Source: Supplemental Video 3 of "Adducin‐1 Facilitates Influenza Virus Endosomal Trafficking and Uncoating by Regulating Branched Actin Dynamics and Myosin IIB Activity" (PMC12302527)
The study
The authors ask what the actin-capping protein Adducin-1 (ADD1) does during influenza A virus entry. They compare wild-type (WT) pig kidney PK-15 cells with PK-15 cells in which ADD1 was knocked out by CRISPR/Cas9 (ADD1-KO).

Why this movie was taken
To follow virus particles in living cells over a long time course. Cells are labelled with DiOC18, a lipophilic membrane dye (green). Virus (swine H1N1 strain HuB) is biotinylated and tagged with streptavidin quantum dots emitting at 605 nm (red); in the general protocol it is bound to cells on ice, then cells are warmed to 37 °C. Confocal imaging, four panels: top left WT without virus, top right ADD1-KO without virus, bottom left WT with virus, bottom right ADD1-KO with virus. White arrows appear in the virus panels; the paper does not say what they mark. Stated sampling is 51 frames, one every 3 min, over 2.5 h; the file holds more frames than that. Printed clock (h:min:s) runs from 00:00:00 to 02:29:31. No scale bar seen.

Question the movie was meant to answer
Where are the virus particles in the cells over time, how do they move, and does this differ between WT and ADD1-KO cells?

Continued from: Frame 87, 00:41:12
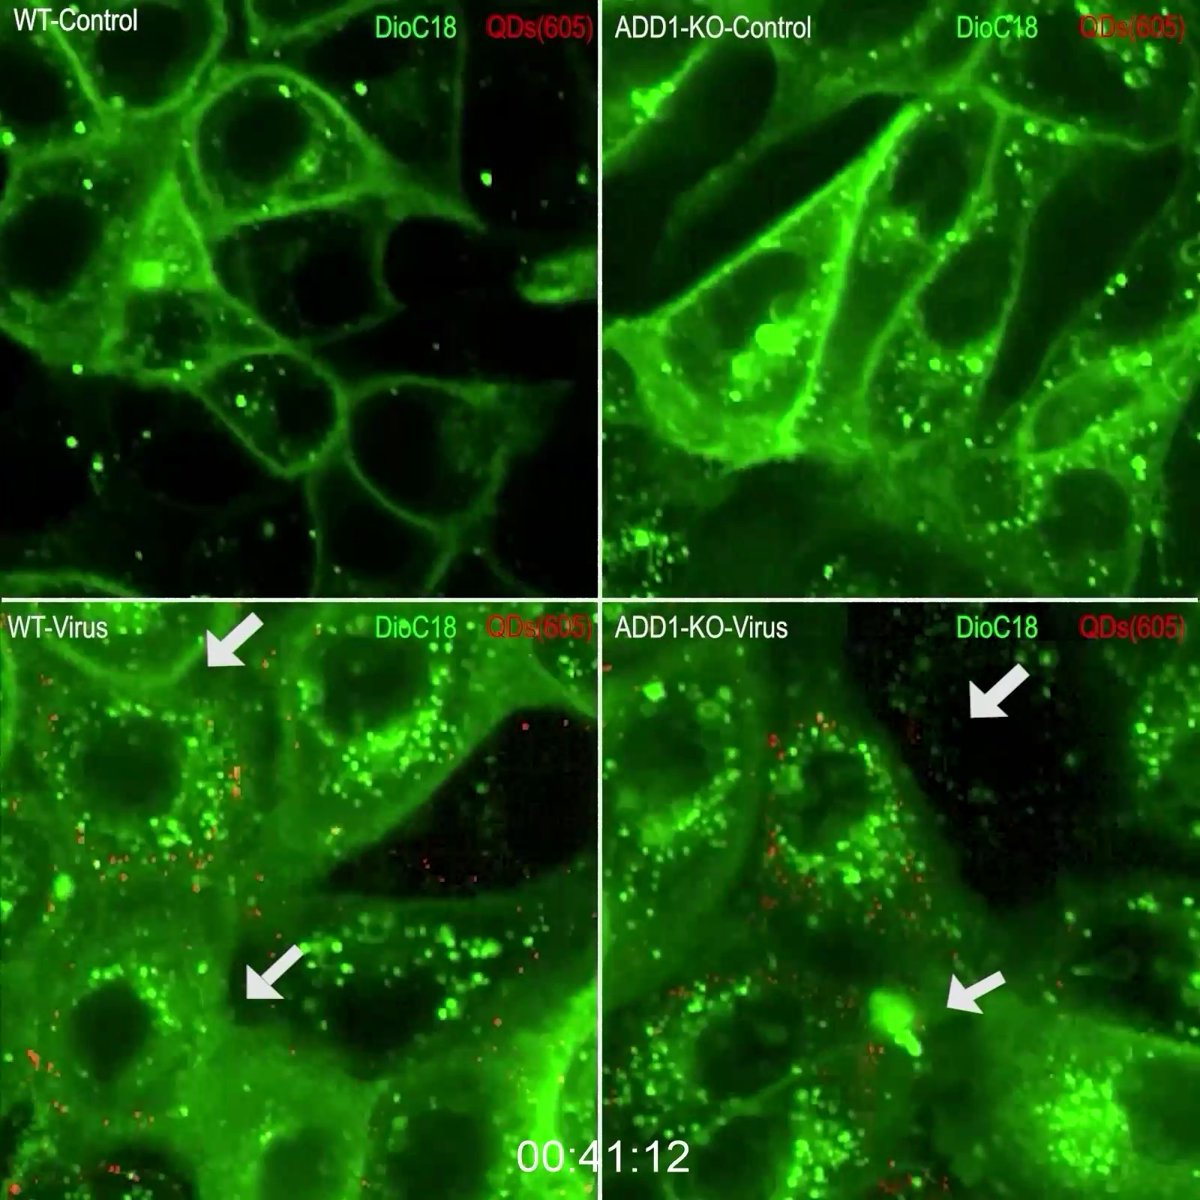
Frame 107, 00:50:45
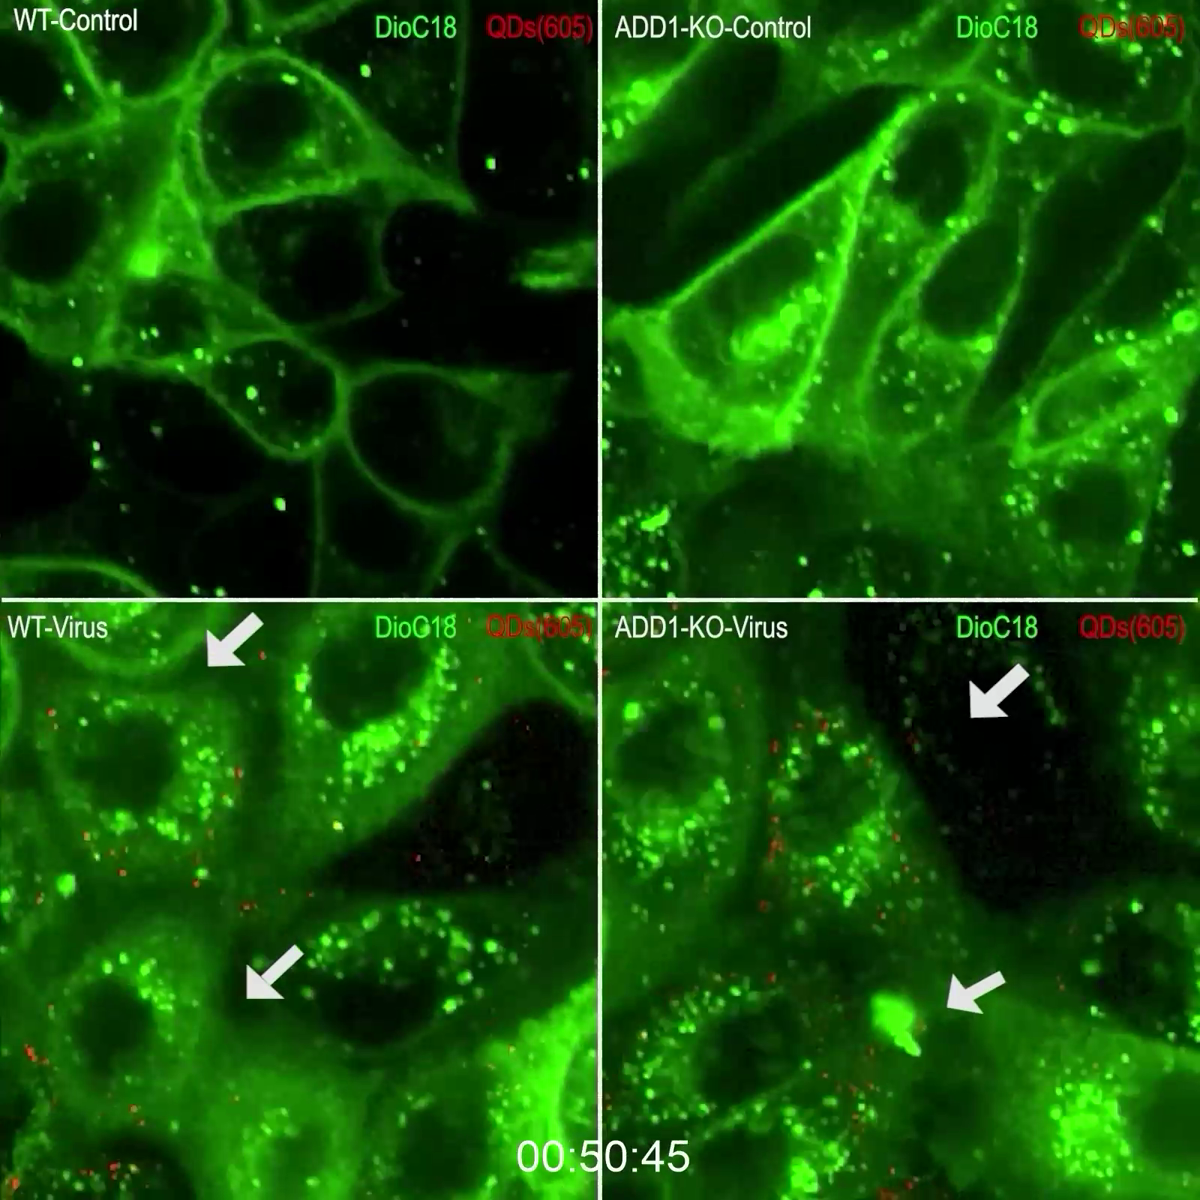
Virions in the WT field become much less visible within ten minutes, still without an inward wave: resolved QD spots fall from about 44 at 41 min to about 20 at 51 min, while the knockout field keeps about 20. The WT clump beside the central nucleus remains until about 47 min, then loosens into weaker QD puncta at much the same distance from the nucleus, and fewer virions show below that nucleus and in the dark gap. Its endosomes may have separated, or virions moved out of focus; QD spots also fade in the gap, where no perinuclear delivery is happening, so a focus change is likely. Fading QD signal does not by itself show fusion or genome release. The overlapping QD and DiOC18 spot near the gap persists.

In the knockout, vesicles of the virus-rich cell shift from a clear ring to a patch mainly on one side of the nucleus, while QD puncta stay along the outer side. Host vesicles and most virions thus still do not move as one population.

The uninfected knockout cell's compact body opens into loops from about 44 min and looks coiled by 50 min, so its compaction was temporary, or its orientation to the section changed.

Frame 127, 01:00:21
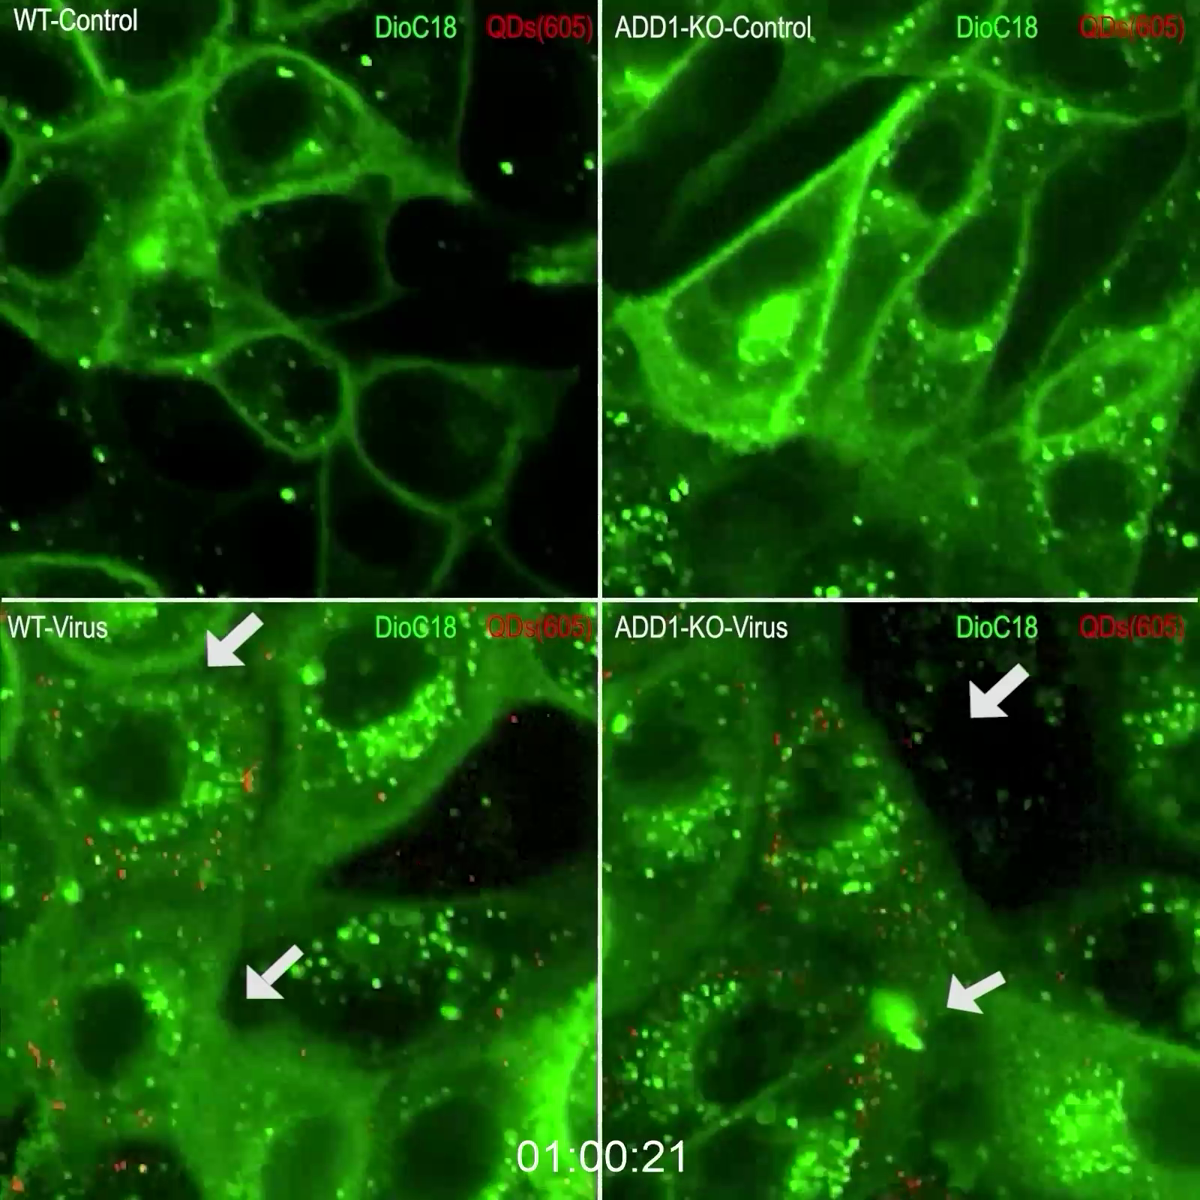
Virions in the WT central cell remain held beside the nucleus rather than moving inward. A compact QD clump is visible again by 60 min, between the perinuclear vesicles and the cell border, near where the earlier one faded, and more puncta show below the nucleus. The earlier clump may thus simply have left the section and returned, although regrouping of endosomes is possible. Cell edges have sharpened and DiOC18 vesicles look finer, which favours a focus change. The overlapping spot near the gap is visible until about 57 min, then loses both its QD and DiOC18 signal in the 60-min sample. The whole vesicle has therefore moved or left the section, rather than releasing its virion.

In the knockout, virions still lie mainly outside the virus-rich cell's vesicle patch, and others form a loose row near a neighbouring cell's border. Neither genotype shows net delivery to the nucleus.

The uninfected knockout cell's coiled membrane closes into a compact body by about 55 min and stays so. It has thus alternated between open and compact forms, through reversible folding or rotation, without virus.

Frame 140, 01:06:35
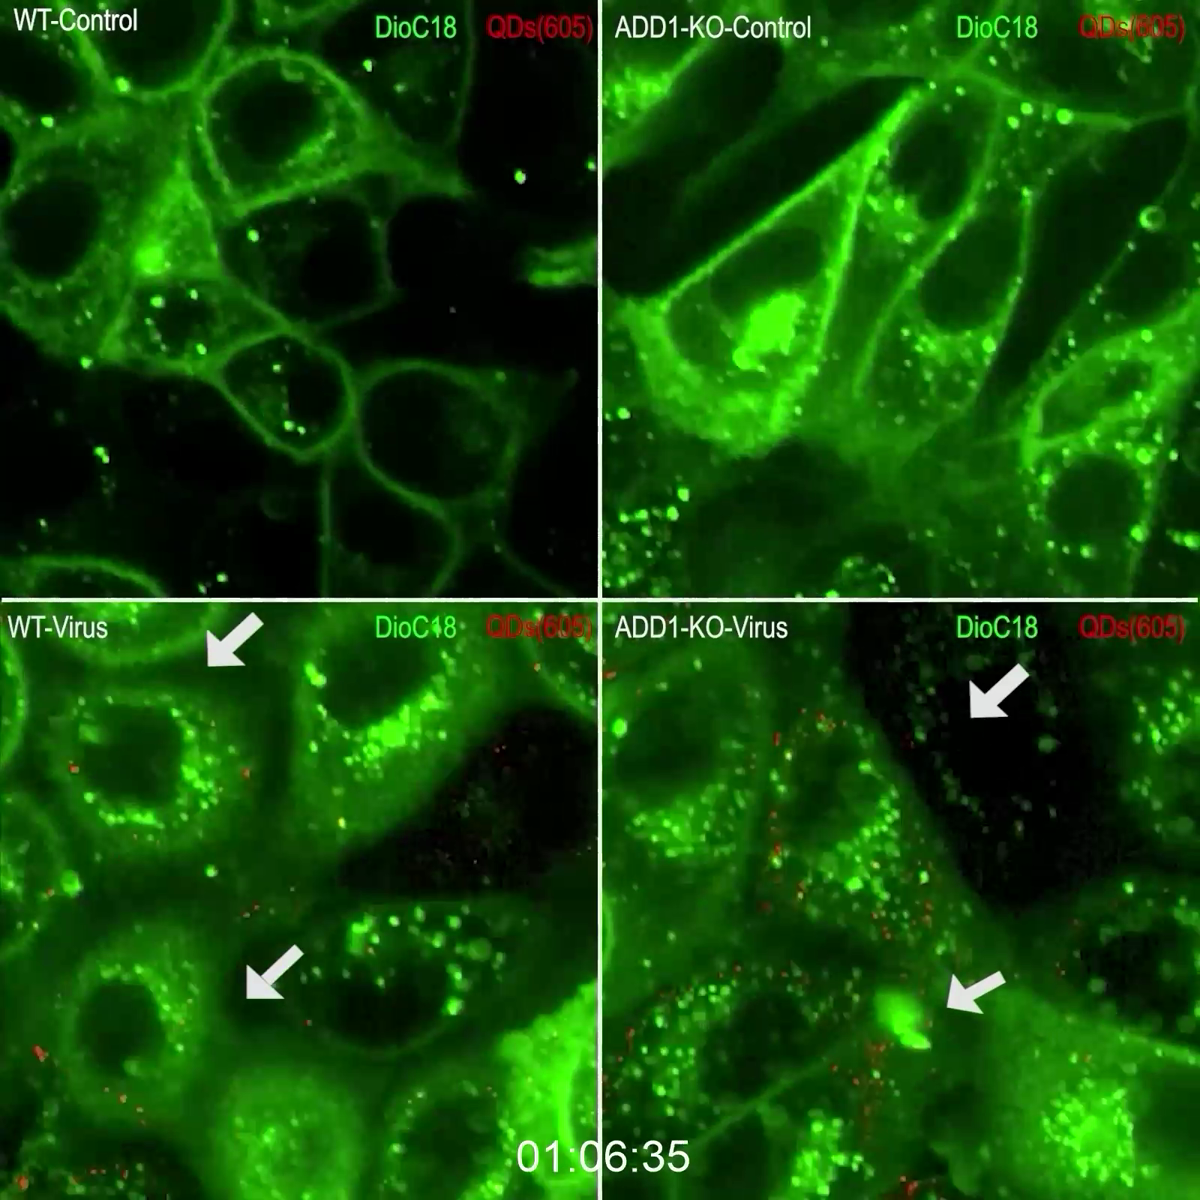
Virions in WT probably lie at a different height from the dye-rich vesicles, rather than having been lost or delivered. Between about 63 and 66.5 min the central cell's QD clump shrinks to a small spot at its edge, and most puncta below the nucleus disappear, while the DiOC18 vesicles stay as a sharp perinuclear ring. Resolved QD spots across the WT field halve over these six minutes, from about 31 to 15. The cells also look rounder and separated by darker clefts, as they would if the section moved up, above their thin, spread margins. The missing virions would then be low in the cell or at its basal surface, although trafficking cannot be excluded. The spot of overlapping QD and DiOC18 signal is back at the gap-side cell's edge by about 64 min, in the place it held at 57 min, so it was out of the section rather than gone.

In the knockout, virions persist along the outer side of the virus-rich cell and near the neighbouring border, with more now visible toward its lower edge. As the WT section changed, the apparent WT loss is not evidence of an ADD1 effect.

The uninfected knockout cell's membrane body stays compact.

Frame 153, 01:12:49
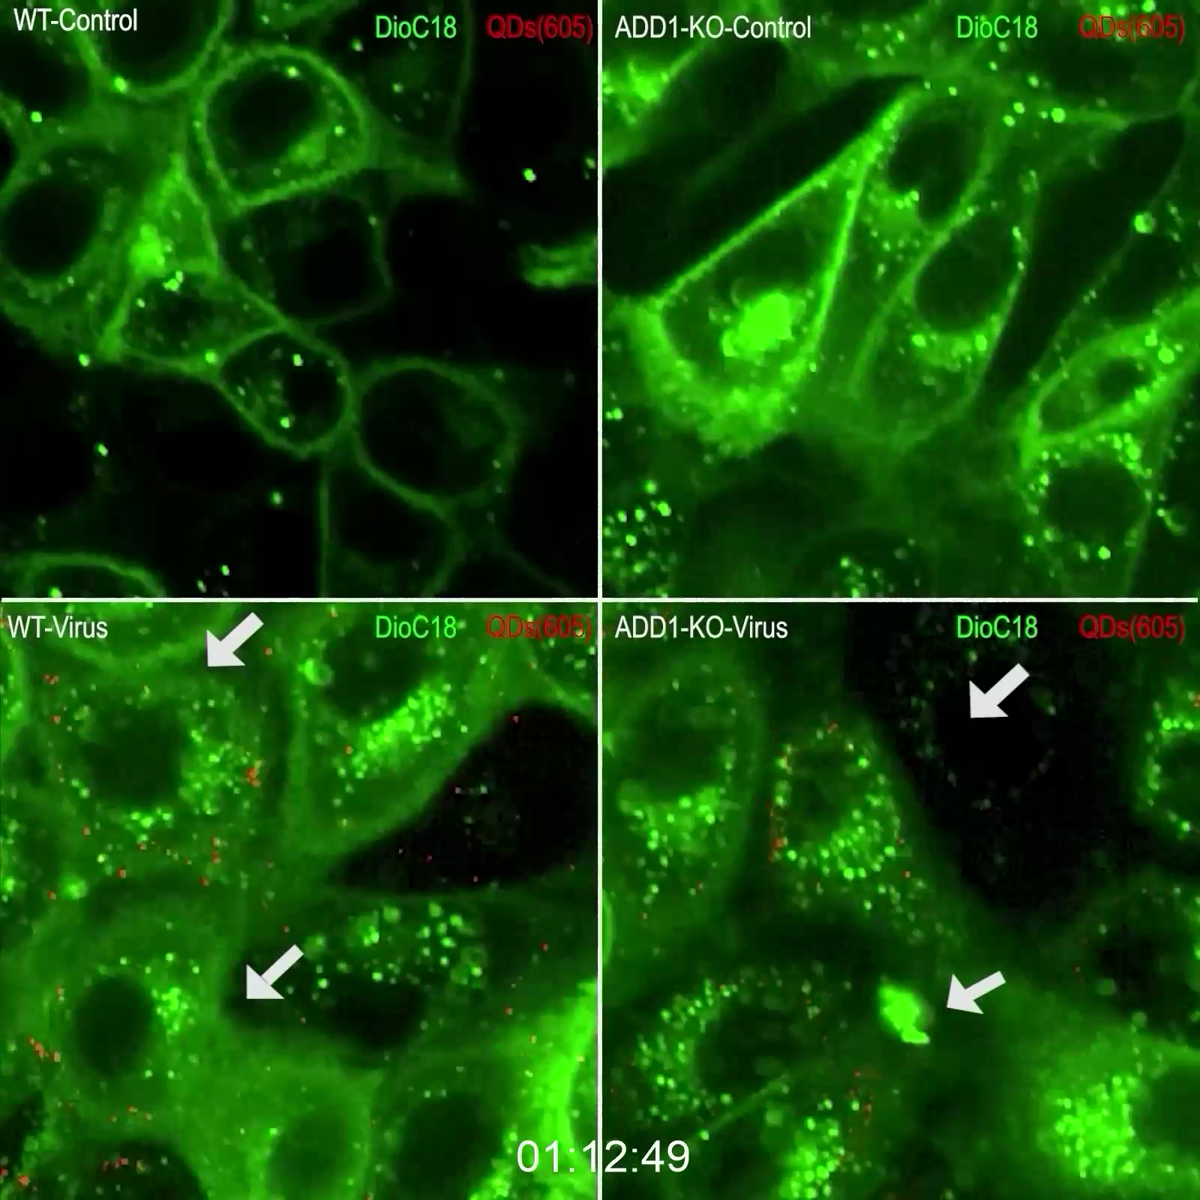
The WT virions were mostly still there, which supports my reading that many lie lower in the cells than the dye-rich vesicles. By about 70 min some QD puncta have returned around the central cell. By 73 min its clump is visible again at the outer edge of the vesicle cluster, with many puncta below the nucleus and a few in the dark gap; resolved QD spots across the field are back to about 30. Over the same steps the cells look broader, the clefts between them fill, and the vesicle ring becomes a patch, as a section moving back toward the spread cell base would show. The clump has now reappeared twice near the same place, so it is probably a fairly stable group of endosomes or surface-bound virions. The overlapping spot at the gap-side cell's edge stays in place but is much dimmer in both QD and DiOC18 at 73 min, as a vesicle partly out of the section would be.

In the knockout, the virus-rich cell's vesicles form a ring again, with virions along its outer side. Resolved QD spots across that field drop from about 23 to 8, and those toward the cell's lower edge are now sparse, so virion counts without ADD1 also seem to depend on focus.

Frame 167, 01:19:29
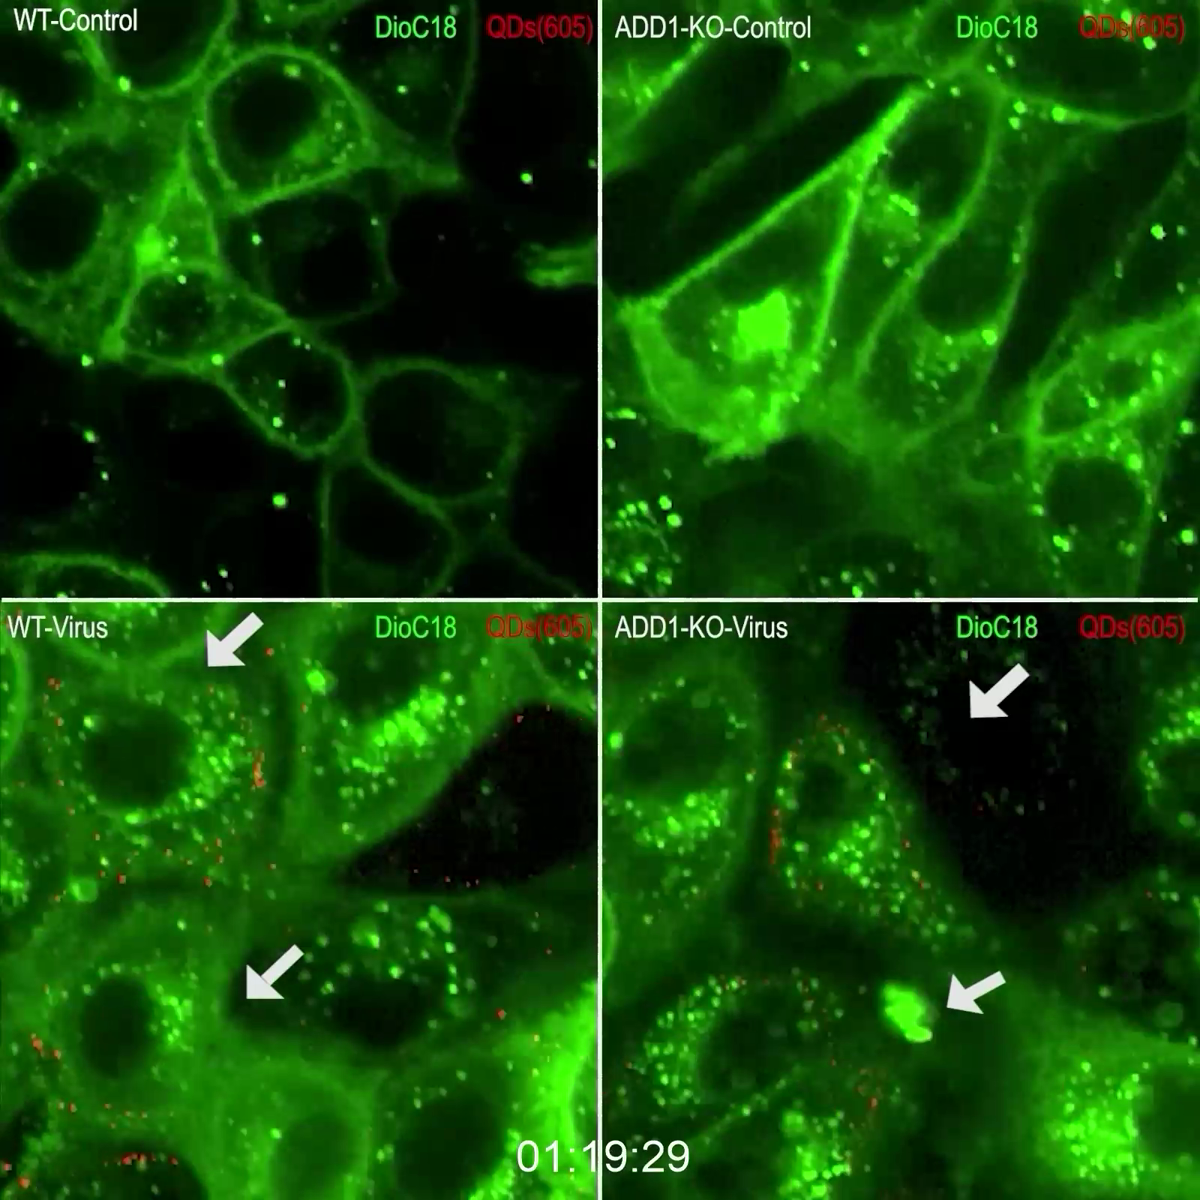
Virions remain near the cell periphery in both genotypes, now in lines that suggest they are held at the lateral membrane or just beneath it. In the WT central cell, the QD clump becomes an elongated streak by 79 min, parallel to the darkening cleft with its neighbour and outside the DiOC18 vesicles. An arc of QD signal also stands out along a cell edge lower in the field. In the knockout, signal on the virus-rich cell's outer side forms a similar streak, while its vesicles change from a ring to a looser spread. Cortical retention or slow uptake could produce such lines, as could a section cutting the cell wall differently. They appear without ADD1, so they do not require it. The WT clump stays visible as the cleft darkens, so height alone may not explain its earlier loss.

In the uninfected knockout, the membrane body stays compact, but vesicles replace a neighbouring cell's clear nuclear outline from about 76 min, probably through a focus shift.

